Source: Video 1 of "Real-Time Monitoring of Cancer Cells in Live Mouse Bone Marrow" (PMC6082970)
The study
The authors set up two-photon imaging of bone marrow in live, anaesthetised mice, through a skull window or in an opened donor femur placed under a dorsal skin window in a recipient mouse, to watch cancer cells and host cells.

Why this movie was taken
It is part of the basic check of the femur graft model. Donor mice could receive cancer cells by tail vein before the femur was taken. Green is GFP in host myeloid-lineage cells, probably LysM-GFP; the paper is unclear whether donor or recipient carries it, and CX3CR1-GFP mice were also used. Red and second harmonic signal were also recorded; what red labels here is not stated, and grey is probably second harmonic. Single panel, 12 frames, printed clock 0 to 11 min, about 1 min apart. Stacks used 1 µm steps over 30–50 µm depth. Printed scale bar 50 µm (the caption says 30 µm, so the match is not certain).

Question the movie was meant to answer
What is the state of the tissue in the transplanted femur marrow, and what do its cells do over the recording?

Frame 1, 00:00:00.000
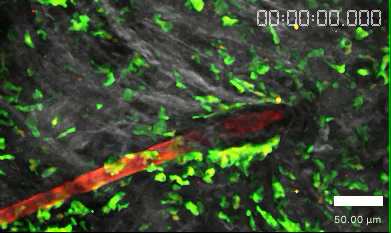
The graft is a piece of donor femur marrow kept alive under a recipient mouse's skin window. Marrow normally makes and stores myeloid cells, packed around thin-walled sinusoids through which mature neutrophils and monocytes leave for the blood. Transplantation cuts that blood supply, so the marrow depends on reconnection to the host, and surgery itself usually recruits myeloid cells. The movie tests whether these cells are alive and moving, and how they relate to the surrounding structures.

Many GFP-positive myeloid cells, roughly 10 µm across, occupy the tissue. Some are round, but many are elongated or branched, shapes that suit crawling neutrophils or spread monocytes and macrophages, although one frame cannot show motility. They lie among fibres that are probably collagen, seen by second harmonic signal. So much fibre and such loose packing suggest a fibrous region, perhaps bone lining, repair tissue or overlying skin, rather than dense marrow.

Myeloid cells line a straight, unidentified red-channel structure about 15–20 µm wide, massing along one flank near its dim end, which tapers inside a dark sleeve free of fibre. It could be a vessel with cells on or around its wall. The closed end and sleeve fit an autofluorescent hair in its follicle at least as well, and neutrophils gather at follicles in inflamed skin (PMC11971313). Overlap in a projected stack cannot place cells inside the structure, and flow is not yet testable.

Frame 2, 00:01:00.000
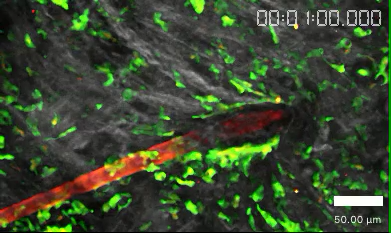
The myeloid cells are alive and reshaping, and most stay in place over this minute, but at least one crawls. Below the red-channel structure, a bent, elongated cell moves its centre about 6 µm roughly parallel to the structure and leaves a small GFP-positive fragment or neighbour behind its rear. That is within the range of crawling leukocytes in other tissues. The many cells holding position could be resident macrophages or arrested neutrophils, and one minute cannot tell these apart.

Farther along and below the structure, another elongated cell and its smaller neighbour send out thin processes that close a gap of roughly 10 µm and now ring an unlabelled space. This could be a macrophage probing or enclosing a dark cell or debris, or two cells bending around an obstacle; one frame cannot show uptake. Above the structure, a branched cell thins through its middle and dims, consistent with retraction or with part of it leaving the imaged depth. Fibres and the red-channel structure stay fixed, so sideways drift does not explain these changes.

The mass along the flank holds firm, suggesting adhesion. The red-channel structure shows no clear flow, leaving its identity open.

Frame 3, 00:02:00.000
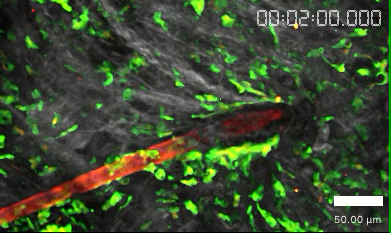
Most myeloid cells remodel their outlines faster than they change position, more like local probing than migration through the graft, but one keeps crawling. Near the flank mass, the elongated cell that moved last minute shifts another 5 µm away from the small GFP-positive fragment or neighbour while its outline thickens, about 11 µm in two minutes in one direction. That is sustained travel, not a single step.

Farther along and below the red-channel structure, the ring has reopened: the bridging process is gone, leaving a compact larger cell and a separate crescent-shaped neighbour around the unlabelled space. The earlier enclosure therefore looks transient, which favours brief probing or contact over completed engulfment, although a process leaving the imaged depth could look the same.

Toward the far side of the graft, beyond the dim end, a rounded cell polarises: it puts out a blunt process toward a ring-shaped neighbour about 17 µm away, while other cells there carry long, thin processes. Protrusive activity is therefore not confined to cells touching the structure. This active shape change suggests living cells with working actin, but does not establish that the graft is perfused. The flank mass and fibres remain in place.

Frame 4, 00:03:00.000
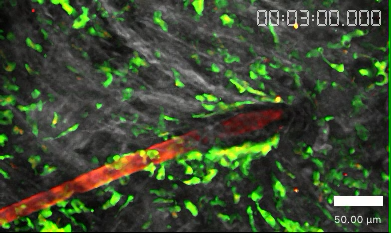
The myeloid cells next to the red-channel structure are now stretching and reaching while their bodies stay anchored. Just below it, a cell that was round at about 11 µm draws out to roughly 15 µm, narrowing toward the structure, where a dimmer cell already lies along the edge. Nearby, a cell gains a clearer neck toward the flank mass. The travelling elongated cell advances about 3–4 µm more and almost meets the cell ahead of it. Actin-driven extension from an attached body would give the stretching, but whether these cells are drawn to the structure or following local contacts is a guess.

On the graft's far side, the polarised cell now reaches its ring-shaped neighbour. A stout process bridges the gap and about half of the cell's GFP signal has left its old position, so this is a body on the move, not just a contact. Above the structure, a dim cell breaks into faint, irregular pieces while its neighbour becomes a thin streak, probably through spreading or leaving the imaged depth, since nothing else indicates death.

Two rounded cells overlying the structure stay put, while a flatter one beside them spreads along its upper edge. The structure's mottled interior is unchanged after three minutes. That weighs against a flowing vessel and makes a hair more plausible, though a stalled vessel remains possible.

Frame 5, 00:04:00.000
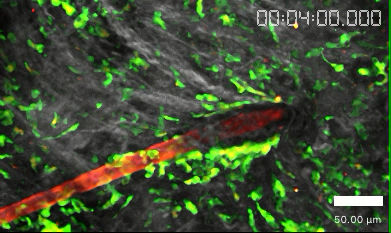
Two myeloid cells just below the red-channel structure now move their bulk toward it, turning last minute's reach into a step. The cell that had stretched from a rounded base through a narrow neck now has a broad foot about 9 µm wide against the structure, partly overlapping the dim cell already there, and its far end has drawn in by roughly 4 µm. A neighbour nearer the flank mass likewise widens at the end that had been its neck, while its bulbous rear slims. This fits amoeboid crawling, with the front adhering and actomyosin contraction probably pulling the body forward. It modestly strengthens the case for local attraction or adhesion to the structure, but two cells cannot establish chemotaxis.

The clearest travel is far from the structure. Beyond the dim end, the polarised cell has now emptied most of its old position and its bulk lies about 17 µm away, beside the dark spot of the ring-shaped cell, trailing a thin tail. The previous occupant fills out on the opposite side, as if making room. So the machinery for rapid crawling is not confined to the structure's edge.

Not all cells advance: one beside the stepping pair curls into a bent shape with a rounded lower lobe. The flank mass and the rounded pair overlying the structure hold firm. The fibre texture shifts slightly, suggesting a small depth change, so cells that merely dim cannot be read as leaving or dying.

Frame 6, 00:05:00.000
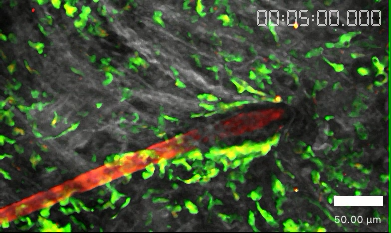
The myeloid cells remain dynamic at their contacts, and the rounded pair overlying the red-channel structure now joins in. A rounded cell with a dim centre loses its outline and becomes an irregular patch continuous with its neighbour. Flattening or crawling along the surface would do this, though a projected stack cannot separate spreading from overlap.

Just below, the cell that stepped toward the structure keeps its broad foot there and overlaps the edge slightly more, while its curled neighbour tightens into a hook. Farther down, the lobed pair smooths out and thickens a tapering process about 10 µm long, pointing toward a small cell that has itself elongated. On the far side, a long process linking two cells has shortened and opened a gap, again suggesting transient contacts, while the cell that travelled still trails its tail.

The large flank mass persists, and no flow is apparent in the red-channel structure.

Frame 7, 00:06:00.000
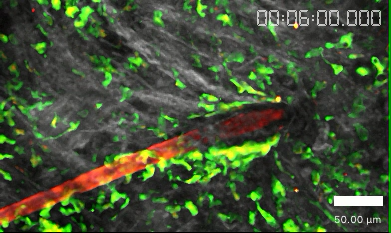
The myeloid cell that had been stepping toward the red-channel structure now completes the move. Its trailing end draws in another 2–3 µm, about 8 µm in three minutes, leaving a short, compact body against the edge. Front adhesion followed by rear contraction, probably driven by actomyosin, fits amoeboid crawling, and one cell's arrival still does not prove attraction. Its hooked neighbour stays attached, but its smooth lower lobe becomes ragged, as if sending out new protrusions.

Farther below, the branched cell beside the earlier ring thins its stalk toward the structure and thickens an arm toward its crescent-shaped neighbour, nearly enclosing the unlabelled space again. The pair returns to the same site, perhaps to probe a persistent object, though uptake is not shown.

Beyond the dim end, the travelling cell pulls in its tail and gathers into a bulky body around the dark spot, ending a relocation of about 17 µm. Below it, another cell reaches a neighbour again through a fine process. The flank mass persists, and flow remains undetected at this frame rate.

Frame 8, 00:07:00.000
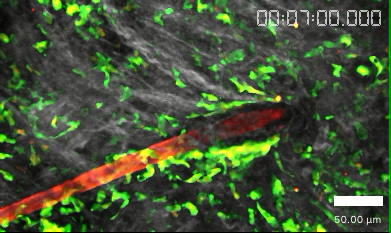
Arrival at the red-channel structure now looks like lasting adhesion: the myeloid cell that compacted against its edge holds its position, and an elongated neighbour reaches across to touch or overlap it. GFP-positive cells now cover about half of the narrow strip along this edge, compared with about a third four minutes ago. The hooked cell keeps its upper end attached while its lower lobe, ragged a minute ago, extends about 5–6 µm away from the structure and curls around a small unlabelled spot. That supports new protrusion; the curl could be a cup or vacuole, but uptake cannot be shown.

On the opposite side, cells draw into a longer, nearly continuous line, and a small protrusion appears at the structure's upper edge, perhaps from a cell lying over it. The branched cell farther below now joins its crescent-shaped neighbour along one side, still without fully enclosing the space.

Beyond the dim end, the fine intercellular process fades almost completely and its cell swells a second lobe away from the former contact, consistent with retraction and a change of direction, or with a depth change. The flank mass persists, and flow remains undetected.

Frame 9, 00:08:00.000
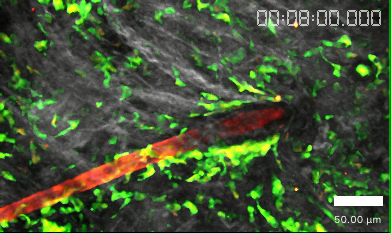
The myeloid cells keep making and withdrawing contacts, while some now gather more densely beneath the flank mass. There, a gap between the mass and the strand below fills with lobed cells, one with a dark centre (a nucleus, vacuole or unlabelled cell). Short-range crawling or spreading would do this, though cells entering the imaged depth would look similar. Next to it, an arm that had reached away from the mass shortens by about 5 µm.

The hooked cell stays attached at its upper end, but its curl reopens into a two-pronged cup, arguing against completed uptake. On the opposite side, the line of cells breaks up as an arched cell separates into dimmer pieces and a rounder body. The small protrusion there lengthens to about 8 µm along the edge, suggesting a cell creeping along it.

Beyond the dim end, a thin process nearly 20 µm long again links the same two cells, so a lost contact is remade within a minute. Farther out, a cell held in a round space free of fibre keeps its place but looks larger and brighter than two minutes ago, by spreading or by rising into the imaged depth. Flow remains undetected.

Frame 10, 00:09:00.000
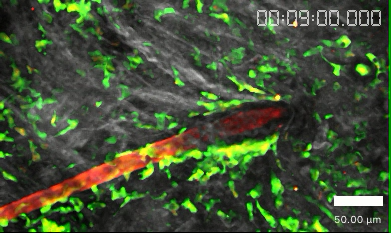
The myeloid cells keep extending while anchored, and another one reaches the red-channel structure. Just below it, a cell that had been separated by a small gap shifts about 4 µm and now touches the edge, while its stalk fades. Nearby, a short attached protrusion sharpens to a point. The hooked cell stays fixed at its upper end, but its two-pronged cup collapses into a compact, ragged lobe, further evidence for probing rather than uptake.

Farther down, a branched cell raises a new lobe as a thin extension and a slender neighbour replace two rounder bodies, nearly bridging them. On the opposite side, faint pieces resolve into a column-like cell rejoining the line, by spreading or entering the imaged depth. The small protrusion on the upper edge does not advance, weakening my suggestion that it was creeping.

Beneath the flank mass, the dark-centred outline disappears, but the cluster stays. Beyond the dim end, the long process persists, so some contacts outlast a minute. Mottling inside the structure keeps its pattern, again showing no flow.

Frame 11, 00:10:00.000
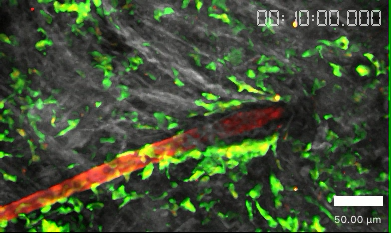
The myeloid cells keep exchanging contacts rather than settling into a fixed network. Beyond the dim end, the long process breaks in its middle, leaving a short curved stub on the upper cell and a tapering point on the lower one, whose two-lobed body stays elongated. Just above, the cell beside the ring-shaped cell draws into a tapered shape and joins it. Contacts there last a few minutes at most, probably through repeated actin protrusion and retraction.

Beneath the flank mass, cells merge into a more continuous sheet and the nearby curved arm connects to it. An elongated cell at its margin sends a tapering tip outward by about 3 µm. This could be local packing or overlap through depth. The hooked cell smooths its ragged lobe into a leaf-shaped body without leaving the red-channel structure, again probing rather than uptake.

Farther below, the outlined unlabelled space breaks open as its neighbour becomes compact. On the opposite side, the column-like cell draws in its base, and a rounded cell lengthens from about 11 to 15 µm. Flow remains undetected.

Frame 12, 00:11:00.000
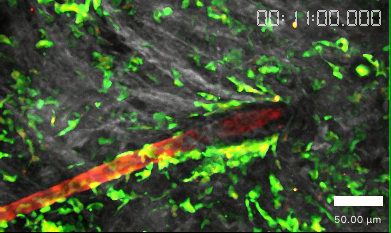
The myeloid cells end the recording alive and still active, most probing near where they began while a minority have travelled. The hooked cell keeps its attachment to the red-channel structure through a pinched neck, while its leaf-shaped body bulges away and splits into two prongs. This repeats its earlier cup, so cycles of protrusion and retraction fit better than progressive uptake. Beside it, a thin curved process bends back into an arch toward the neighbouring pointed cell.

Beyond the dim end, the two-lobed cell extends its tapering process again, about 10 µm, nearly reaching its former partner. Those contacts are therefore revisited, rather than simply short-lived. Farther below, one branched cell gathers into a bulkier body, and a triangular cell gains a lobe or touching neighbour.

Away from the structure, one small cell on the opposite side crawls about 4 µm further from it in this minute. Another, among the fibres, has moved about 18 µm since the start, so crawling is not directed only toward the structure. The sheet beneath the flank mass persists. With mottling still fixed, the movie supports living, motile cells, but shows neither perfusion nor the structure's identity.

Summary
Myeloid cells in marrow are made, stored and released into blood, and also patrol tissue by actin-driven crawling and probing. Here GFP-positive cells sit among probable collagen fibres, beside a straight red-channel structure. Most reshape in place, extending processes and bridging gaps that are made, lost and revisited within minutes. A minority travel. One cell below the structure moves about 14 µm between 0 and 3 min. One far beyond the dim end relocates about 17 µm between 2 and 6 min, ending around a ring-shaped neighbour's dark spot. From 3 to 6 min, a cell just below the structure stretches toward it, plants a broad foot and draws in its rear by about 8 µm, consistent with amoeboid crawling. Others keep their attachments while their free ends form cups and lobes, repeatedly withdrawn.

These steps add up to local gathering on one side. After correction for rising display brightness, GFP-positive cover along the structure's lower edge grows from about 32% at 0 min to 52% at 7 min and then levels off near 50%, while the zone 12–32 µm farther out falls from 32% to 24% by 11 min. Remote tissue changes little (about 10% to 11.5%), and the opposite edge shows no lasting gain. Cells probably move in from nearby, although entry from other depths could contribute. Fibres and the structure's mottling stay essentially fixed.

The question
Partly answered. The imaged tissue contains living, active myeloid cells: they change shape throughout, and a few crawl 10–20 µm within the recording. Cells probe, contact one another and gather along one edge of the red-channel structure, without a streaming population.

The movie does not establish that the graft is healthy or perfused. No flow is apparent, but one frame per minute would miss fast blood cells. Nor does it show that this field is marrow: the loose, fibrous tissue could be repair tissue or overlying skin. Donor or host origin, myeloid subtype and any cancer cells cannot be identified.

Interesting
1. Myeloid cells consolidate along one edge of the structure, mostly between 2 and 7 min. This could be early neutrophil clustering; in inflamed skin, neutrophils move toward hair follicles and cluster there (PMC11971313). The gathering is fairly certain; attraction is a guess, since other cells crawl elsewhere. Track cells in three dimensions, with Ly6G and macrophage markers, and block LTB4 signalling.

2. The structure may not be a vessel. The paper's companion depth series appears to show the same field: a round red cylinder about 20 µm across with a bright rim and dark core, ending in a tapered tip inside a sleeve with little fibre, and the large myeloid mass lies outside it, along the sleeve's rim. Its caption speaks of vascular connections between graft and recipient, but a hair in its follicle, and therefore skin, fits the closed end and fixed mottling better than a vessel, even a stalled one. I am moderately confident. Injected dextran, emission spectra and a deeper stack reaching bone would test this.

3. Several cells surround dark spots or spaces. Far beyond the dim end, one dark spot about 5 µm wide persists while the cell around it appears to be replaced by the newcomer, which suggests an object visited in turn rather than a nucleus. Nearby, a cell curves around another dark space, closing most of the cup by 3–4 min and opening it by 8 min. They may be probing unlabelled cells or debris; depth changes are an alternative. Confidence is low. Nuclear, membrane and pH-sensitive cargo dyes in fast stacks would distinguish these.

